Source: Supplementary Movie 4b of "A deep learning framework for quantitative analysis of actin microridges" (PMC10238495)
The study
The authors film microridges, actin-rich ridges on the apical surface of outer epidermal (periderm) cells, in living, anaesthetised zebrafish embryos around 48 hpf. They segment them with a neural network and measure shape, flow and deformation.

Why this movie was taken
It is the flow analysis of a small region, about 4.4 µm wide, apparently in a flank periderm cell (inferred from the text; the caption gives only the number). The line is Tg(actb1:GFP-utrCH), labelling F-actin; no perturbation is described. Confocal data, shown as computed maps. Panel 1: segmented microridges, intensity in false colour, with magenta arrows for optic-flow velocity to the next time point. Panel 2: velocity divergence (red positive, net outflow; blue negative, net inflow). Panels 3 and 4: tensile and compressive strain rates. Panels 5 and 6: deviatoric elongation and shrinkage rates, excluding local area change. In panels 3 to 6 blue is near zero and red is largest magnitude. Axes in µm, rates per min. The red clock gives each interval, about 0.55 min, from 0.0~0.6 to 10.6~11.1 min.

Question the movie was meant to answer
How are local flow and strain rates distributed within the microridge pattern, and how, if at all, do they vary over time?

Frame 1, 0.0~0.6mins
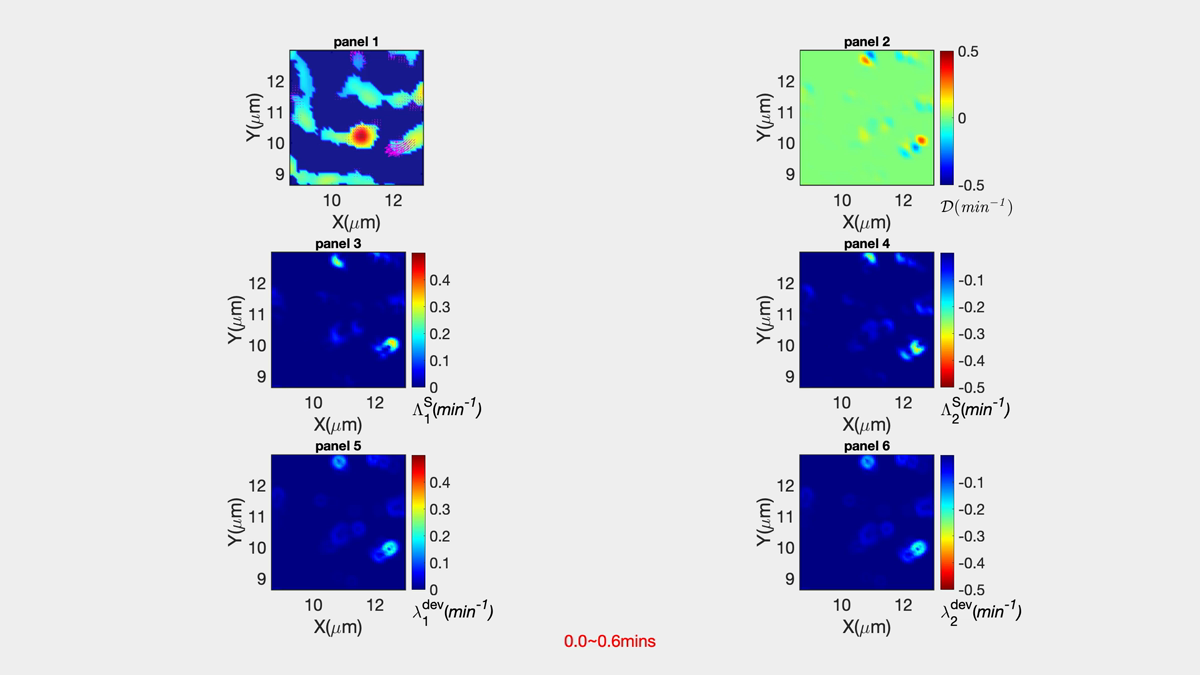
A periderm cell covers the embryo's surface and folds its apical membrane into microridges, low walls packed with F-actin, marked here by the utrophin actin-binding domain. Other work on zebrafish periderm shows that actin-rich pegs join into ridges as myosin II contracts the apical cortex, that Arp2/3-dependent branched actin and keratins help build and stabilise them (PMC7535935), and that established ridges still bend, merge and break, with blebbistatin leaving their length unchanged (PMC4309568). The pattern probably helps hold mucus. This analysis asks where that actin moves, stretches and shortens from one half-minute to the next.

In this first clock interval most ridge length has near-zero divergence and strain rate, with activity confined to small spots. The strongest is at the tip of one segment, where velocity arrows cluster and net outflow lies right beside net inflow, with stretching and shortening around 0.2–0.3 per minute. That pairing suggests actin shifting locally, perhaps a tip extending or retracting, rather than the whole cortex contracting. A second spot is on a small fragment at the edge of the patch. The most actin-rich site, the end of a neighbouring ridge, strains at under 0.1 per minute, so actin density alone does not predict measured flow. Quiet should not be read as fixed: relative to the whole cell, the patch slips by about 1 µm within this interval, and the flow field hardly registers it. Optic flow can also read filament assembly or loss as movement.

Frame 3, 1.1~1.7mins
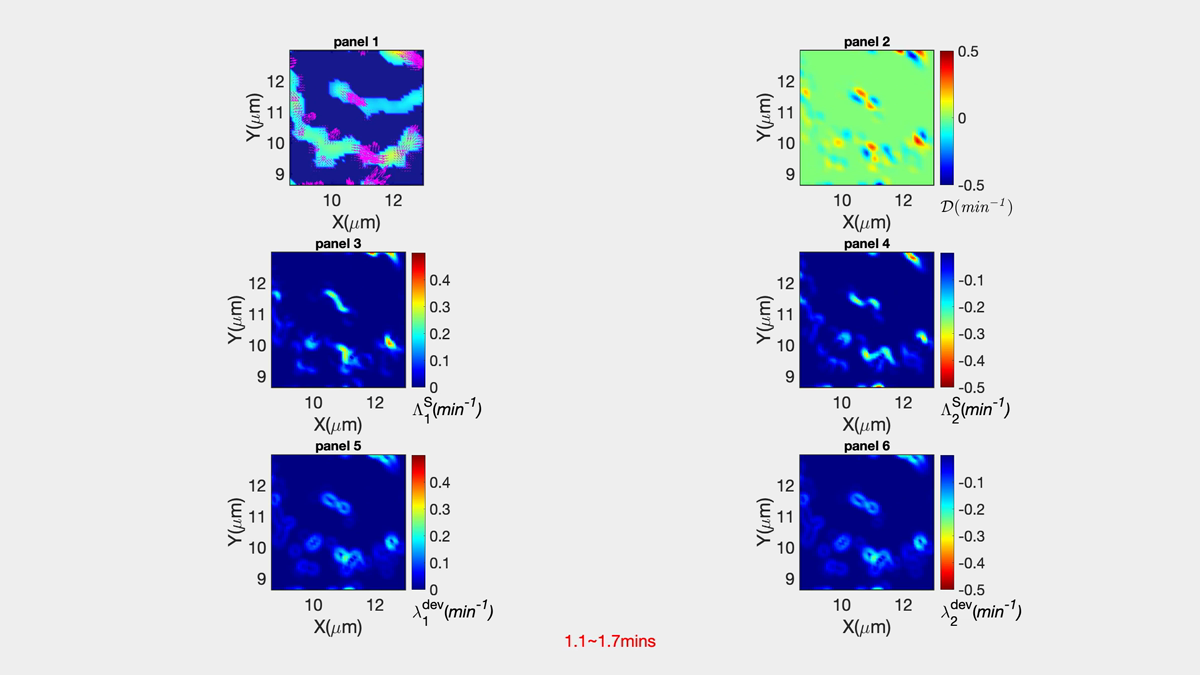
The actin ridges in this patch are filling in a link. The segment whose tip was most active at the start, the actin-rich ridge next to it and the ridge along the side of the patch now form one continuous wall. Faint actin already spanned both openings at the start, at about half the brightness of the segment ends; now the link between the two segments stands at about three-quarters, and the one to the side wall has no dim point left. So a weak connection has probably thickened, rather than two wholly separate ridges meeting. Of the two earlier readings of that tip, extension or bridging fits better than retraction.

The dense actin accumulation at the neighbouring ridge's end has gone, so its low strain did not mean it was stable. Its filaments were probably redistributed into the link or disassembled, though a focus change could also dim it; in other work photoconverted actin leaves and enters ridges within minutes (PMC4309568).

Deformation has spread to more sites but remains focal. After peaking near 0.5 per minute between this ridge and the one above, strain is now mostly 0.2–0.4 per minute, at the new junction, further along the joined ridge and at a bend in the ridge above. Adjacent outflow and inflow suggest local actin remodelling, possibly aided by myosin, which is not labelled. The ridges also shift together, mostly because each image is re-cropped and stretched to the cell's outline.

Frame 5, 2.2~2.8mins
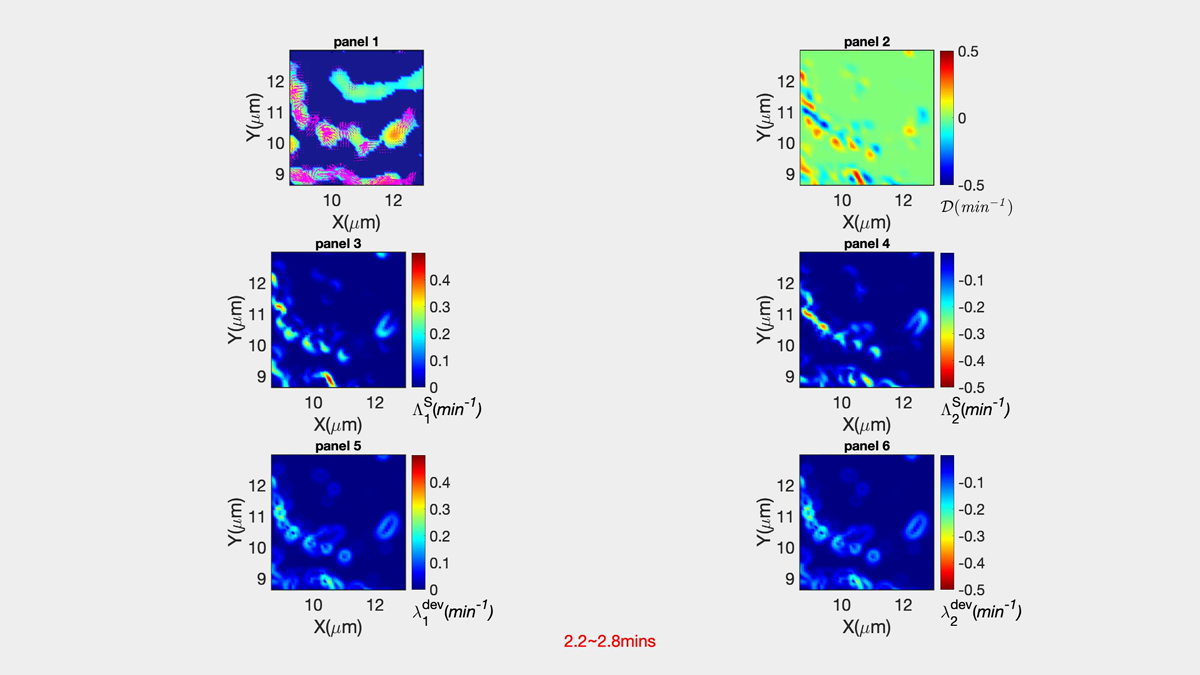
The newly joined microridge is already becoming uneven. Its actin is gathering into denser swellings separated by narrow, dim necks, and the weakest neck has fallen back to about half the brightness of the swellings beside it, so the connection looks weak and may break again, although loss of focus could also thin it. Net outflow and inflow alternate in a chain of small spots along the side wall and into the joined ridge. Stretching there is mostly 0.2–0.4 per minute, and shortening is strongest along the side wall. This suggests that filaments are being redistributed along the ridge, through local turnover, myosin pulling or both.

Deformation sites are short-lived: the bend in the ridge above, active earlier, is now nearly still, and a strong compression at the end of the joined ridge lasted about one interval. The dense swelling near that end now strains only weakly. Deviatoric rates stay below the peak strains, so local area change contributes as well as shape change.

The ridges have shifted together by roughly half a micrometre to a micrometre as another enters the patch. The crop follows the cell's outline, so whole-cell or embryo drift would largely cancel; re-framing of the image explains this better. Strain at that border is less reliable.

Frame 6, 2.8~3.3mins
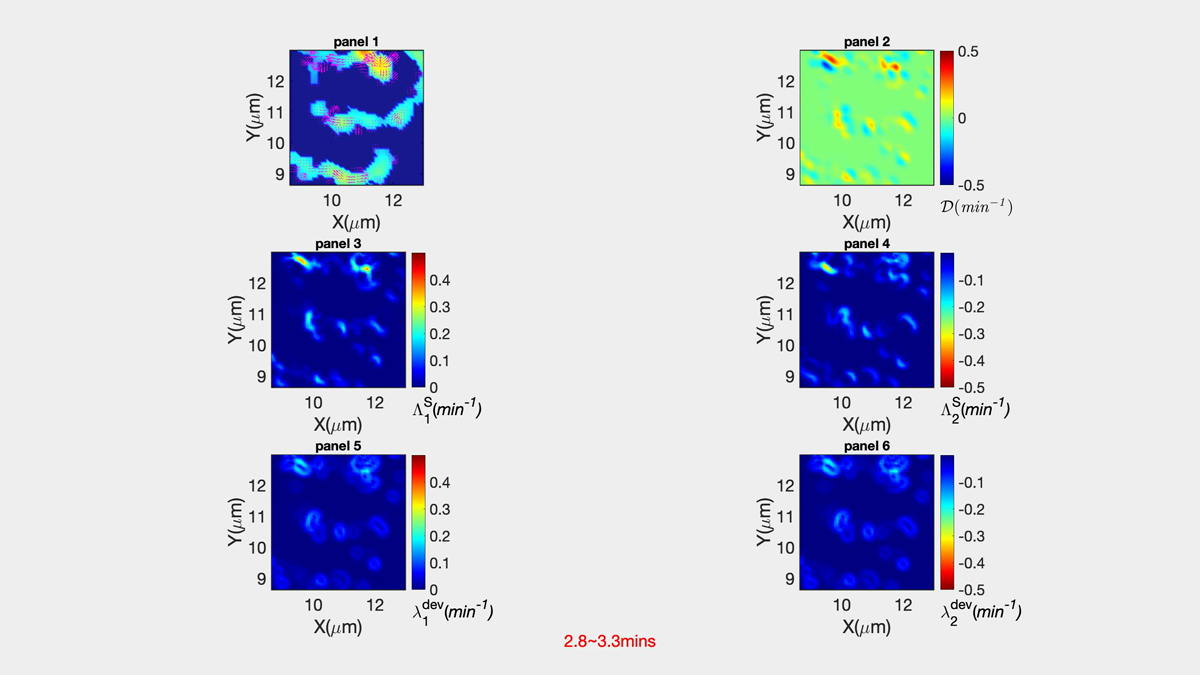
The joined microridge and the quiet ridge above it are the same structures as half a minute ago, with little remodelling of their own; both now lie roughly 1–1.5 µm further along the patch. The quiet upper ridge keeps its curved shape but sits about where the joined ridge was. Ridges across the whole cell line up again once the image is stretched by about a tenth along one axis, so this jump comes from re-cropping the cell to its outline, not from actin flow or a travelling cell.

That weakens the previous note: its chain of strain spans this same jump, which optic flow may misread as deformation along the ridge.

The joined ridge has not broken. Its necks look filled and its swellings flatter, perhaps through actin redistribution or better focus. The upper ridge's free end carries a small knob on a slimmer neck. Strain has fallen to about 0.1–0.2 per minute in both ridges, mildest at the joined one. A ridge that has come back into the patch strains most, around 0.3, including beside its actin-rich end; paired outflow and inflow there suggest local rearrangement, though the border makes this less certain.

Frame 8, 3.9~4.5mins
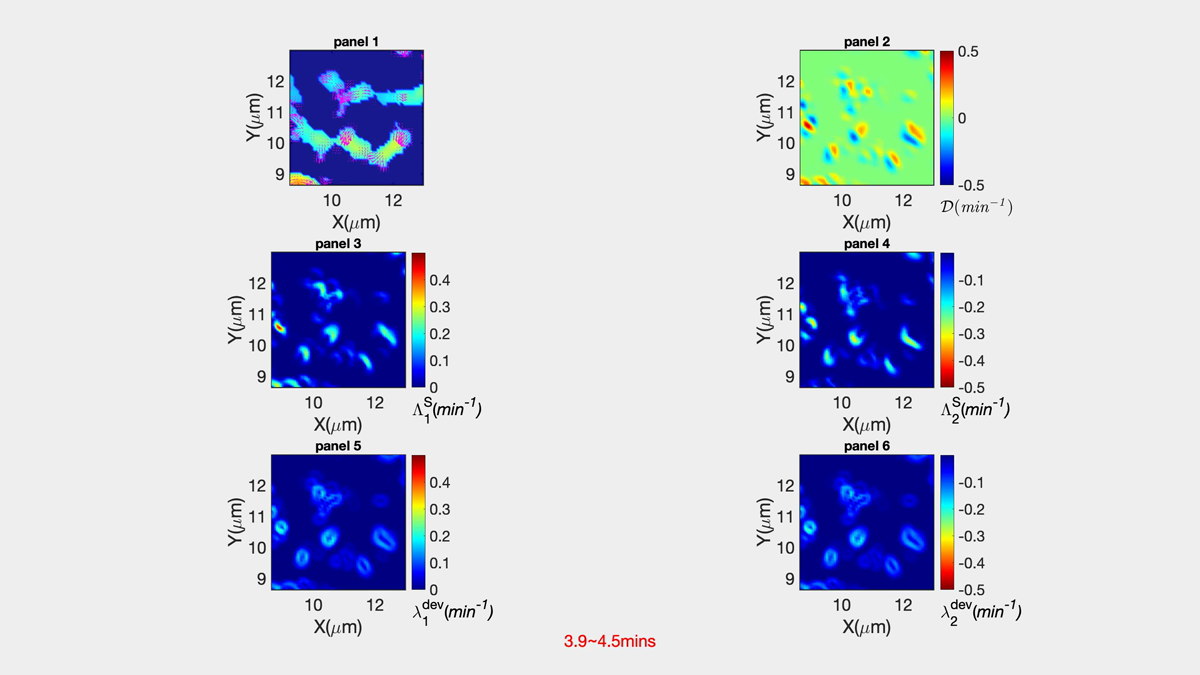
The joined microridge, recognisable by its upturned end, is still the lower of the two ridges; the patch has slid back roughly a micrometre over it. This reversal again matches a change in how the cell was framed and stretched, about a tenth along one axis, so it does not report cell movement or actin flow. It makes the strain burst of the interval before uncertain, whereas this interval has a shift of only about 0.25 µm and is among the more trustworthy.

The joined ridge remains continuous but is beaded again: broad actin swellings alternate with narrower stretches. Paired inflow and outflow recur at several spaced sites along it, probably where filaments are being redistributed between swellings. The upper ridge strains mainly at its free end, which is knobbed and has a short spur; its outer length is nearly still.

Compression near that end briefly read about 0.5 per minute across the shift, then dropped to about 0.2, while the joined ridge now shortens at 0.2–0.35. Deformation is therefore local and changes from interval to interval, with deviatoric rates here low, around 0.1–0.2.

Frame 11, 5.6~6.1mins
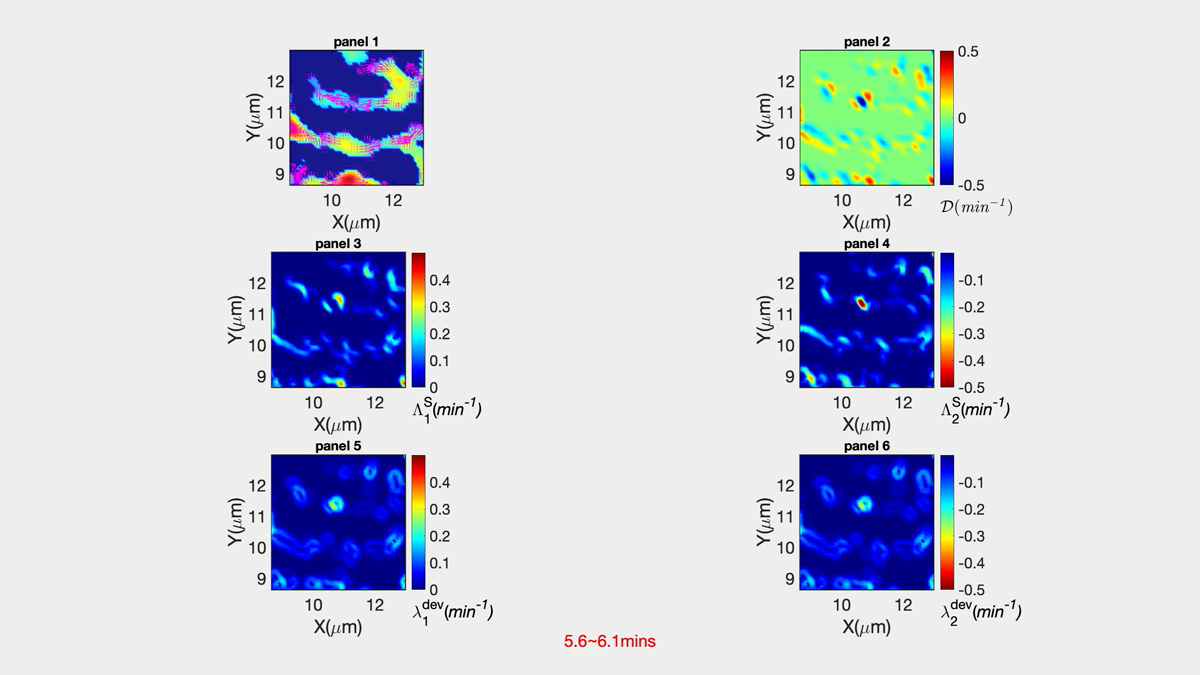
The periderm cell's ridge maze does not carry on from the time points on either side. Across the whole cell, this pattern matches those labelled 5.0 and 6.1 min poorly (correlations about 0.4 and 0.5), while those two match each other at about 0.8, the usual value for half-minute neighbours. A whole maze that rearranges and returns within a minute is implausible, so this time point has probably been placed out of sequence.

It still shows a state of this region. An upper ridge, blunt at one end with a small spur, runs into a thick, actin-rich wall at the other. A lower ridge continues from the side wall, where actin is dense, and forks at its far end. By place and attachment, the lower one probably corresponds to the joined ridge and the upper one to its neighbour with the free end; bending and fusion of the joined ridge need not be invoked.

Weak strain, about 0.1–0.2 per minute, is scattered along both ridges, and one spot on the upper ridge compresses at about 0.5 beside net outflow. Because the flow compares two poorly matching patterns, these values do not report actin rearrangement over half a minute. The same holds for the activity at the joined ridge's upturned end in the interval just before. One interval earlier, a legitimate neighbour, the joined ridge smoothed its beading without breaking, so its necks look like passing thin spots.

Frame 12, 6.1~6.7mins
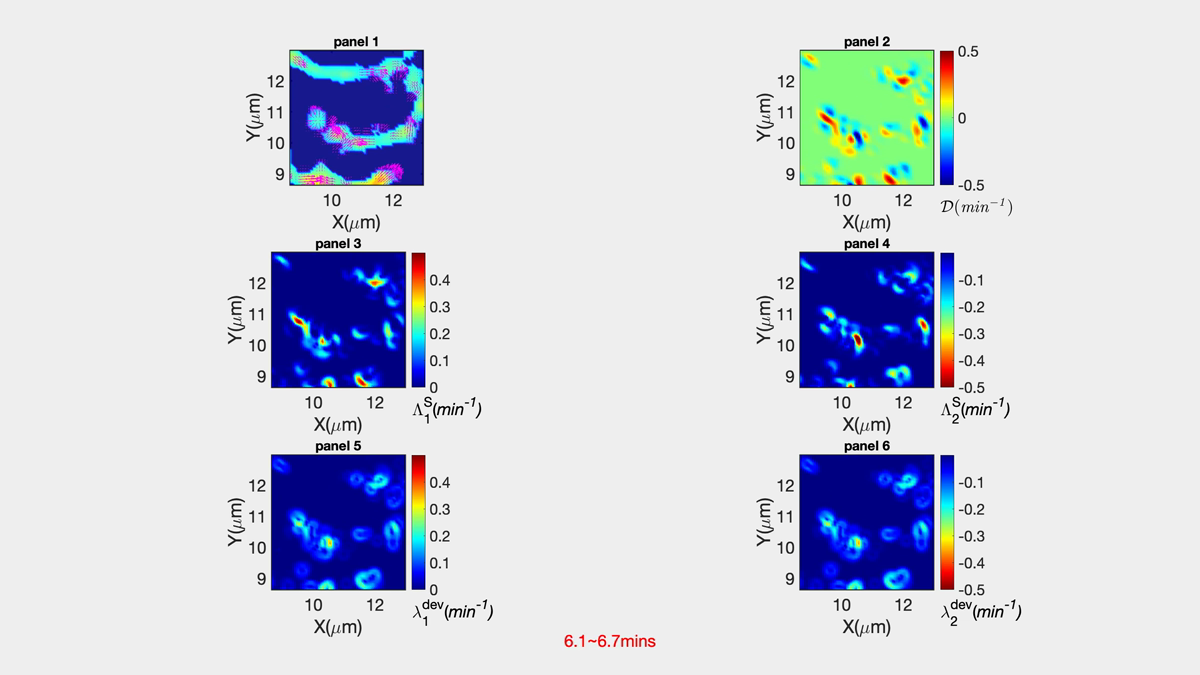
The maze has returned to the pattern labelled 5.0 min, confirming that the time point in between was out of sequence. The ridge crossing the middle is the upper one with the free, knobbed end; the joined ridge, with its swellings and upturned end, now lies at the lower border because the patch is framed differently.

The upper ridge curves at its far end into the wall leading to the ridge above. That link was already visible beyond the patch at earlier time points, so it is not a new fusion. At its free end the knob, seen repeatedly since 2.8 min, is now a peg-like piece that looks almost separate. Yet actin in the neck keeps about 70% of the peg's brightness, much as before, so the peg is a lasting thin-necked end rather than a ridge caught breaking.

Strain reads about 0.4–0.5 per minute at a few sites: the peg shows net outflow and stretching, while the ridge nearby shows net inflow and compression. Local contraction or actin turnover could do this, but the next time point is displaced by more than 2 µm and compressed by about a sixth along one axis, so I do not trust these peaks. Their rough coincidence with compression in the previous interval means little, since that interval compared poorly matching patterns.

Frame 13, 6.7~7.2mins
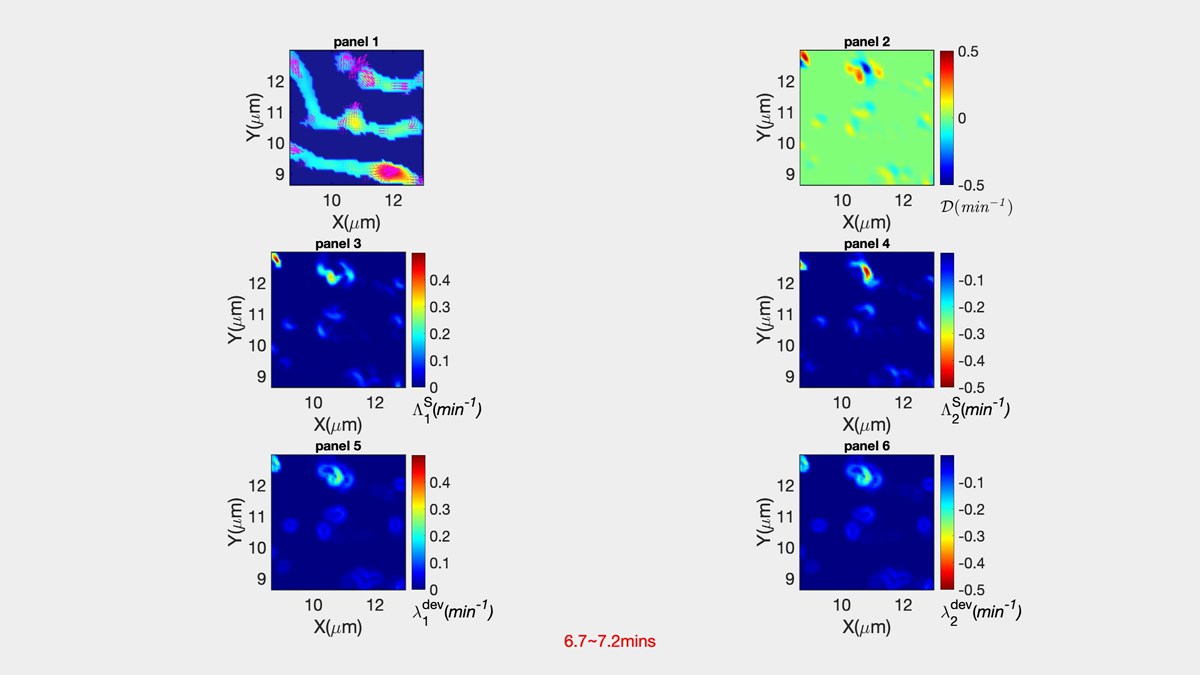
The same three ridges are here, reframed by more than 2 µm. The upper ridge with its peg lies near the upper border; the joined ridge crosses the middle, continuous with the side wall and carrying one swelling; and the next ridge below, with a dense actin accumulation, lies near the lower border. The match across the whole cell is good, so these are displacements of the image, not rapid breakage and refusion. The joined ridge has stayed whole.

The peg now appears detached in the segmented pattern by about 0.15 µm, but the raw actin signal across that neck is still about half the peg's own. The connection has thinned rather than clearly broken, since blur from the two ends also contributes.

Compression at the neck reads about 0.45 per minute with net inflow flanked by net outflow, and the rest is nearly still, mostly below 0.15. Neither should be read as actin behaviour: the cell pattern at the next time point matches this one poorly (about 0.5), so it is probably not the next moment in the cell's life. That such a mismatch yields so little strain also shows that a quiet map is no proof of a stable ridge, including at the dense accumulation, which again barely deforms.

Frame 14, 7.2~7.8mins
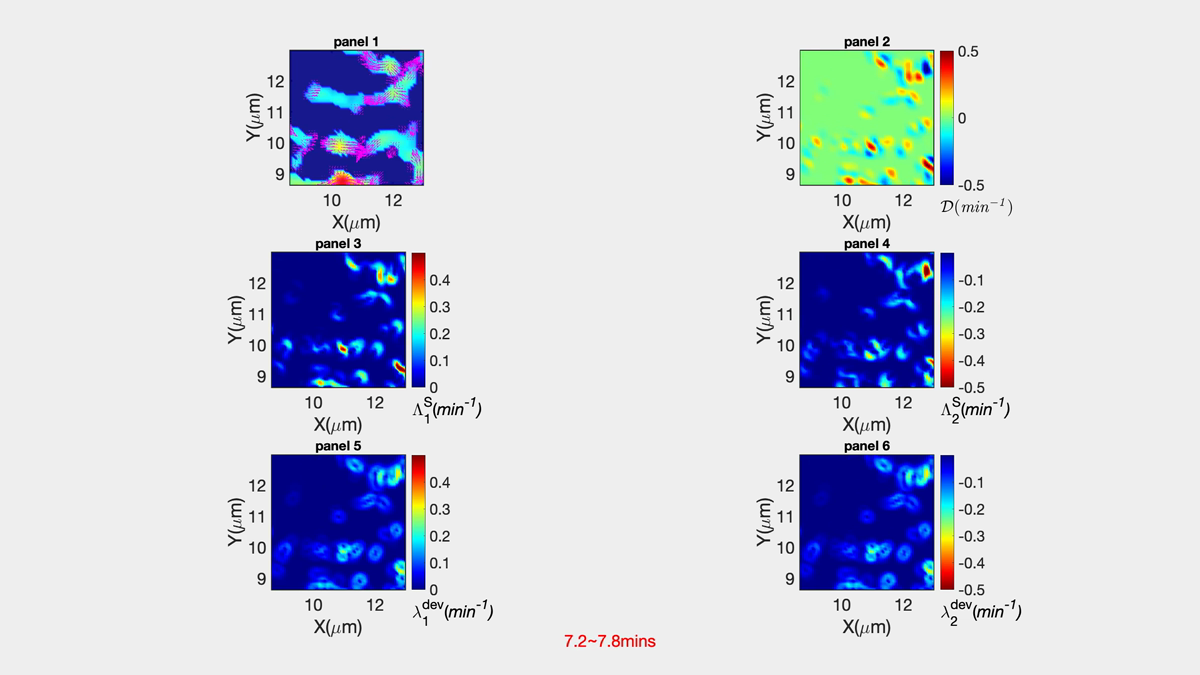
The periderm cell now shows the pattern seen at 5.6 min, not the one just before it: the whole maze matches the former at about 0.8 and the latter at about 0.5. These two probably are true neighbours in time, and this stretch of the movie does not follow from the peg-bearing state. The peg has therefore not been shown to be absorbed.

Read against 5.6 min, the upper ridge keeps its place and blunt free end, with less of a spur, and the thick wall at its other end has resolved into a slimmer branch joining it to the ridge above. The lower ridge, which was continuous, now has separate-looking beads with thin actin between them. Local actin redistribution could explain both.

This interval is a sound one for strain, because the patch slips by only about 0.15 µm. Deformation is scattered over many sites, about a tenth of the area exceeding 0.1 per minute. Stretching reaches 0.4–0.5 per minute around the branch and at a narrow part of the beaded lower ridge, where net outflow beside inflow suggests actin turnover or pulling between swellings. The strongest compression, about 0.5, lies at the border and is less reliable.

